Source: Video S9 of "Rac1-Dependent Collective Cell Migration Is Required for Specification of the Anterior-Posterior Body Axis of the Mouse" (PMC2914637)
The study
The authors use mouse mutants and live imaging to ask what the small GTPase Rac1, a regulator of the actin cytoskeleton, does in the anterior visceral endoderm (AVE). The AVE is a group of cells in the visceral endoderm, the epithelium covering the surface of the embryo. They compare wild-type embryos with embryos lacking Rac1 everywhere or only in some tissues.

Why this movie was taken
It is the live recording of a Rac1 null embryo, to set beside wild-type recordings. The embryo was dissected at e5.5 in mid-afternoon, cultured and imaged from 6 pm; its genotype was confirmed the next day. Green is the Hex-GFP transgene, which marks AVE cells; other cells are not labelled. Single panel, one embryo. A stack of 23 slices, 2 µm apart, was taken every 10 min; the caption does not say how the stack is displayed. The movie covers the first 5 h (printed clock 0:00 to 5:00, h:min). No scale bar is visible in the two frames seen, and the embryo's orientation is not stated.

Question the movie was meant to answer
How do the shape, outline and position of the Hex-GFP cells behave over time in an embryo without Rac1?

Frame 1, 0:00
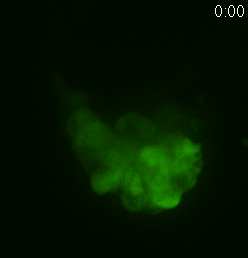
At e5.5 the mouse embryo is a small cup of epiblast joined to extraembryonic ectoderm and wrapped in a single epithelium, the visceral endoderm. From other work, AVE cells arise at the distal tip, become tall and columnar, and switch on Hex (PMC4216468). Over about 4 to 5 h they move up one side to the epiblast-extraembryonic border, while still part of the epithelium (PMC3274502). There they secrete Nodal and Wnt inhibitors that mark the future anterior. Wild-type AVE cells send long projections from their basal side as they travel. Rac1 normally drives such protrusion by activating the WAVE complex, and through it Arp2/3 branched actin, so this null embryo tests whether the cells can change shape and move without it.

Here the AVE cells have been specified despite lacking Rac1, since Hex-GFP is on, at levels that differ between neighbours. They line the closed, convex end of a cup, with dimmer cells trailing up one flank, so the compact group is very probably at the distal tip, its convex margin being the outer, apical surface. Video S10, which follows one cell of this embryo, calls it a distal cluster. Cells along that margin bulge as blunt, rounded lobes, and I see no long projection, though thin ones could be too faint to detect. Dark round areas may be apical vacuoles, common in visceral endoderm (PMC6629654), or unlabelled cells. One frame cannot show whether the group moves.

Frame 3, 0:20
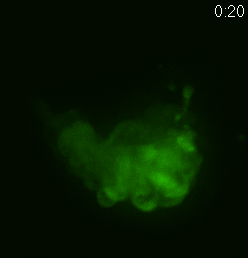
The AVE cells keep changing shape without Rac1, but the group shows no clear advance. The dim flank cells shift toward the tip while the lobes along the outer margin slide round and the bright side rises, together a turn of about 14° in 20 min. The embryo therefore probably turned in the dish, and this displacement should not be read as migration. Two outer lobes show GFP as a rim around a dark interior. In the larger one, already ringed at 0:00, a bright wedge sits on the inner side of the dark space. Single sections of this cell (Video S10) show that wedge and rim are one teardrop-shaped cell, its narrow end pointing inward, toward the epiblast. A dark space at the outer end fits an apical vacuole pressing cytoplasm to the rim and inward.

Beside a bright cell on the proximal border, a beaded, GFP-containing strand appears within 10 min, pointing proximally from where faint specks already lay at 0:00. By 0:20 it is a knob on a thin stalk with separate specks around it, and no continuous link to the group is visible. That breakup suggests shed cell fragments, perhaps from a dying cell, more than a growing projection. A broken protrusion, or material turned into view, remains possible. Rac1-independent actin assembly, for example by formins, could still build thin processes.

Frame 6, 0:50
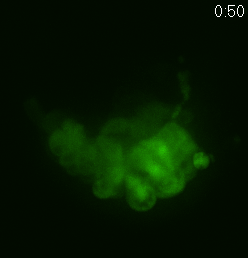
The AVE cells remain one clustered group without net advance. Their activity is local rounding at the outer surface, with no sustained protrusion. By 0:30 a small round GFP-containing body sits at the group's edge, and it stays there, granular and about half the width of a neighbouring lobe. The bright patch farther along that edge dims as it appears, so the two may be the same material moved or turned into view. Its size and texture fit a shrunken, extruded cell or a fragment, though GFP alone cannot show death. The nearby strand's outermost pieces lie farther from the cluster by 0:50, with gaps between them, so fragments are spreading away proximally, which strengthens the debris reading over growth of one continuous process.

On the outer margin, the teardrop-shaped cell rounds up into a dome, with a deeper cleft beside it by 0:50. In single sections (Video S10) its tapered inner end shortens by 0:30 to 0:40, when its height is only about a quarter more than its width, before it swells at 0:50. The bright wedge in the dome is thus probably this cell's own cytoplasm beside its dark apical space. Losing the inward taper could mean loosened basal attachment, or cortical tension overcoming adhesion to neighbours; none of these is measured here.

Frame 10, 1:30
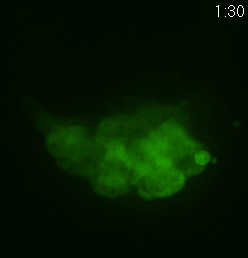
The domed AVE cell becomes slimmer and more nearly flush with its neighbours, so the cell surface can still be reshaped without Rac1. Most of the dome's visible bulk goes between 0:50 and 1:00, leaving a narrow GFP rim around a dark interior, which then sits more nearly level with the margin by 1:30. A single section at 1:00 (Video S10) shows that the cell has not collapsed: it narrows while still reaching from the outer surface well into the group. The rounding was therefore transient. Rho-driven actomyosin contraction along its sides could produce this, since it does not need the Rac-WAVE pathway; squeezing by neighbours is another possibility. A cell-sized dome lasting tens of minutes is large and slow for a typical bleb, and I see no daughter pair to suggest mitotic rounding; a slight turn of the embryo could also hide part of it.

On the proximal border, the bright cells straighten into an angular corner by 1:00. The strand breaks into isolated specks and is largely lost, further favouring debris, although a faint short spur remains nearby. The small round body stays at the margin, briefly lumpy at 1:10, then round again, its fate unresolved. The group as a whole still makes no clear advance.

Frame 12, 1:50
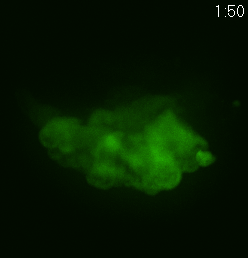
The AVE cells still reshape within the cluster but do not travel as a group. Both ends of the cluster shift the same way, and a detached speck outside it moves in a partly similar direction, so drift or turning of the embryo explains this better than migration. The small round body barely shares that shift and slides outward relative to its neighbours, meeting or overlapping its tiny satellite by 1:50. This suggests it is only loosely attached, strengthening the case for an extruded cell or fragment.

Along the outer margin, the cleft beside the former dome becomes shallower, most clearly after 1:40. Single sections of that cell (Video S10) explain why: it is now a column about twice as tall as wide, its outer end near the margin and a narrower inner end pointing toward the epiblast. Elongation along the apicobasal axis is normal for AVE cells at the distal tip (PMC4216468), so this change of shape does not require Rac1; contraction of the sides, residual adhesion or crowding could produce it. Across the cluster, the bright cells' angular proximal corner sharpens further but does not lengthen into a projection; tension between neighbours is one possible cause. The faint spur nearby is lost, so it was not a sustained protrusion.

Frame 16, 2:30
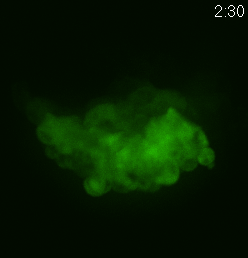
The AVE cells still change shape individually rather than advance together, and the clearest trend is elongation inward. In single sections (Video S10), the former dome cell grows steadily taller and thinner, reaching nearly three times its width by 2:20, with a tapering inner end. This inner extension is directed toward the epiblast, not along the surface as in migration.

Farther along the outer margin, a lobe that was a GFP rim around a dark interior at 2:00 brightens along its outer side by 2:10. It then bulges outward to become a nearly spherical, GFP-filled knob by 2:30, partly separated by a cleft. Cortical tension exceeding adhesion to neighbours could do this without Rac1, as could rounding before division or extrusion; no division or detachment is visible. The large bright lobe shrinks back and a dark cavity opens beside it, so bulging and retraction occur in nearby cells. Dim lobes emerging on the proximal side suggest that some of this is the embryo turning.

The sharp corner persists, narrows and broadens, but does not lengthen into a projection. Between it and the small round body, a GFP rim now surrounds a dark, vacuole-like space. The body remains at the margin, smoother, its satellite now on another side, still consistent with loose attachment.

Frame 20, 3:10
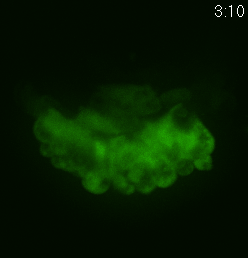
On the proximal border, one AVE corner now tapers into a short, pointed process, so Rac1 loss does not abolish every projection-like shape, although the group still makes no clear advance. The corner narrows from 2:40 to 3:00. By 3:10 it is a thin, curved tip beside a newly opened dark hollow that holds a faint rim. Rac1-independent actin assembly could extend such a tip, but its curve along the hollow equally fits cytoplasm stretched around a vacuole or a dim neighbour. It remains shorter than a cell, and extension is not established.

Along the outer margin, cells become a more scalloped row of rounded lobes, some with dark interiors. A rounded outer lobe need not mean a round cell: at 2:40 the cell followed in single sections (Video S10) is a thin column tapering inward. The spherical knob persists, broadens and regains a dark pocket, with no division or shedding visible, which weakens rounding for imminent division or extrusion. High cortical tension or poor adhesion at the apical surface remains possible. Large dim cells come into view proximally from 2:40, so the embryo probably also rolls.

The small round body presses against the margin from 2:40 and turns lumpy, still attached or overlapping, its fate unresolved.

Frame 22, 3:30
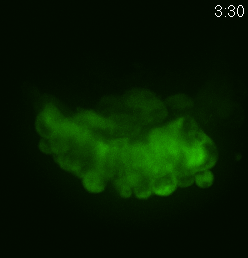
The AVE cells keep rounding up without moving off as a group. The pointed process did not become a sustained projection: its curved tip shortens and blunts by 3:20, then widens into a triangular corner by 3:30, while dim GFP fills part of the hollow beside it. That fits better with cytoplasm rearranging around a vacuole or a dim neighbour than with a stably growing protrusion, though retraction or a change of view could contribute.

Nearby, one cell's GFP collects into a compact patch, separated from a thin outer rim by a dark crescent, again suggesting a vacuole or overlapping cells. On the opposite margin, the knob narrows and loses its dark pocket, while the small lumpy body becomes round again, still touching the cluster. Such reversible rounding suggests cortical tension winning over weak adhesion.

The cluster's two ends shift in opposite directions, and the detached speck moves with the nearer end, so the embryo is probably turning rather than its AVE migrating.

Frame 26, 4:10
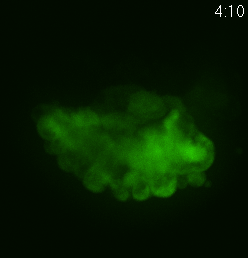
One AVE cell's corner becomes a distinct blunt finger, the clearest projection-like shape so far in this Rac1-null group. At 3:40 the corner arches around a dark, round hollow. The hollow's far wall then fades, leaving the near wall as a finger by 4:00 that thickens slightly by 4:10. It points proximally, the way wild-type AVE cells would travel, but is only about as long as one lobe is wide. The sequence fits cytoplasm left beside an opening vacuole or a gap between cells at least as well as Rac1-independent actin outgrowth, and the finger has lasted only about 10 to 20 min.

Nearby, the compact GFP patch spreads to the cell's outer rim, largely closing the dark crescent, so that cavity is not fixed either. Lobes on the outer margin stay rounded, some ringing dark interiors, consistent with apical vacuoles and with high cortical tension or weak adhesion.

The small round body dims, turns lumpy by 3:50 and has a separate speck beside it at 4:10. It could be a fragmenting extruded cell, but the speck may be its earlier satellite coming free, and the body could be sinking out of focus. The group still makes no clear advance.

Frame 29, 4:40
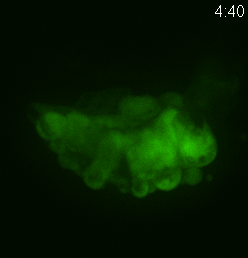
The AVE cells still change shape in place, and the finger does not last as a projection. It shortens and its tip bends by 4:20, then its base broadens until it is a triangular corner by 4:40, with GFP filling the space toward the bright neighbouring cell. This second reversal favours cytoplasm shifting around a vacuole or gap over sustained outgrowth, although turning could contribute.

In that neighbour, the dark crescent reopens by 4:30, then largely fills, leaving a small dark hole. Its smooth dome breaks into a short spike at 4:40, perhaps a remnant of the rim or a new protrusion; one frame cannot say.

On the outer margin, the former knob now looks like the end of a tall column: between 4:20 and 4:40 a band of GFP becomes visible from its rounded lobe deep into the group, roughly twice as long as wide. So this cell, too, seems stretched along its apicobasal axis rather than rounding for extrusion. A dark wedge widens between that column and the brightest cells as a small lobe below it shrinks and fades. Weak adhesion could open such a gap, but an unlabelled cell there would look the same.

The small body becomes smooth and round again, its speck separate, so fragmentation is not established. The group makes no clear advance.

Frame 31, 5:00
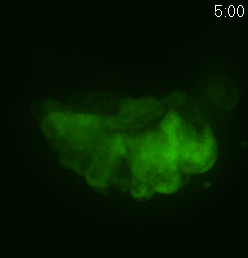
The AVE cells end the five hours still reshaping within one distal cluster, with no clear advance. The bright group's extent from tip toward the extraembryonic region is almost the same at 5:00 as at 0:00, about 5% greater, whereas in a wild-type recording (Video S2) it grows by about 60% as the cells spread up the embryo. From other work, wild-type cells would by now be near the epiblast-extraembryonic border. Hex-GFP stays on, so this embryo fits a failure of movement rather than of specification, although turning prevents an exact measure of migration.

The bright cell's spike thickens into a curved arm by 5:00, continuous with its outer margin, as the hollow beside it deepens. That favours a rim of cytoplasm around a vacuole or gap over a new protrusion. Its neighbour's corner rounds, then points again, without lengthening into a sustained process. Across the dark wedge, the columnar cell stays tall, its bright inner end standing out.

The same bright cell bulges toward the small round body, which is still plain at 4:50 but reduced to a faint rim by 5:00, while its satellite persists. The body may be covered, out of focus or breaking down; engulfment is not shown. The dim end lobe fades and shifts inward as dim round cells come into view on the opposite flank, so the embryo is probably rolling.

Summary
The AVE is part of a one-cell-thick epithelium. In other work, its cells start as tall columns at the distal tip and reach the epiblast-extraembryonic border in about 4 to 5 h, extending long basal projections on the way (PMC4216468, PMC3274502); Rac1 normally supports such protrusion through WAVE and Arp2/3. Without Rac1, these cells still express Hex-GFP throughout, so this aspect of AVE identity does not require it. They stay in one cluster, very probably at the distal tip, and reshape locally. One outer cell goes from a teardrop to a dome by 0:50, then slims; single sections (Video S10) show it becoming a column nearly three times as tall as wide by 2:20 to 2:40. Another swells into a knob by 2:30 and looks columnar by 4:40, and the outer, apical margin is scalloped by 3:10. Rho-driven contraction, weak adhesion or crowding could produce this, but none was measured. A corner on the proximal border is angular by 1:00, tapers at 3:10, blunts by 3:30, becomes a finger at 4:00 to 4:10 and broadens again by 4:40. Dark hollows open and close beside it. A small round body appears by 0:30 and is reduced to a faint rim by 5:00. The embryo turns by about 17° in the first 30 min and probably rolls later, which explains much of the displacement.

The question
Largely answered for this embryo. The Hex-GFP cells change shape continually, by rounding, flattening and elongating along their apicobasal axis. Their outline goes from blunt lobes (0:00) to a scalloped margin (3:10, 4:10), with no long, sustained projection. The best candidate, the finger at 4:00 to 4:10, is about as long as one lobe is wide and reverts by 4:40. The cluster stays distal: its extent from the tip toward the extraembryonic region grows about 5% between 0:00 and 5:00, against about 60% in a wild-type recording (Video S2), as expected if Rac1 is needed for migration. A review reports the same arrest in Rac1 mutants, with little change of cell shape (PMC4216468); here shapes do change, but without travel. Position is still inferred from the cup shape and companion movies, since no fixed landmark is labelled and the embryo turns. Faint projections could be missed, and one embryo cannot establish the cause.

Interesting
1. Cells at the tip lose and regain height: one rounds (0:30 to 0:50), then becomes a thin column (1:40 to 2:40). The caption of Video S10 says some cells seem to have lost contact with the basement membrane, so Rac1 may help hold them there; unbalanced cortical tension or crowding of cells that cannot leave are alternatives. I am fairly sure of the shape changes, but unsure of the cause. A laminin or integrin label with live myosin and E-cadherin reporters, laser ablation of junctions, and ROCK inhibition would test it.

2. A corner on the proximal border repeatedly sharpens, culminating in the finger at 4:00 to 4:10. It could be a Rac1-independent protrusion, perhaps formin-driven, or cytoplasm squeezed beside a vacuole or gap, which I favour at moderate to low confidence. Mosaic membrane and F-actin labels with an endosomal dye, imaged faster in 3D, would separate these; formin inhibition would test the first.

3. The small round body and nearby specks may be an extruded or dying cell, which might mean Rac1 supports survival or epithelial retention. Confidence is low, because the body's fate is hidden and culture damage could do the same. Cleaved caspase-3 staining, a nuclear label and littermate controls would test this.

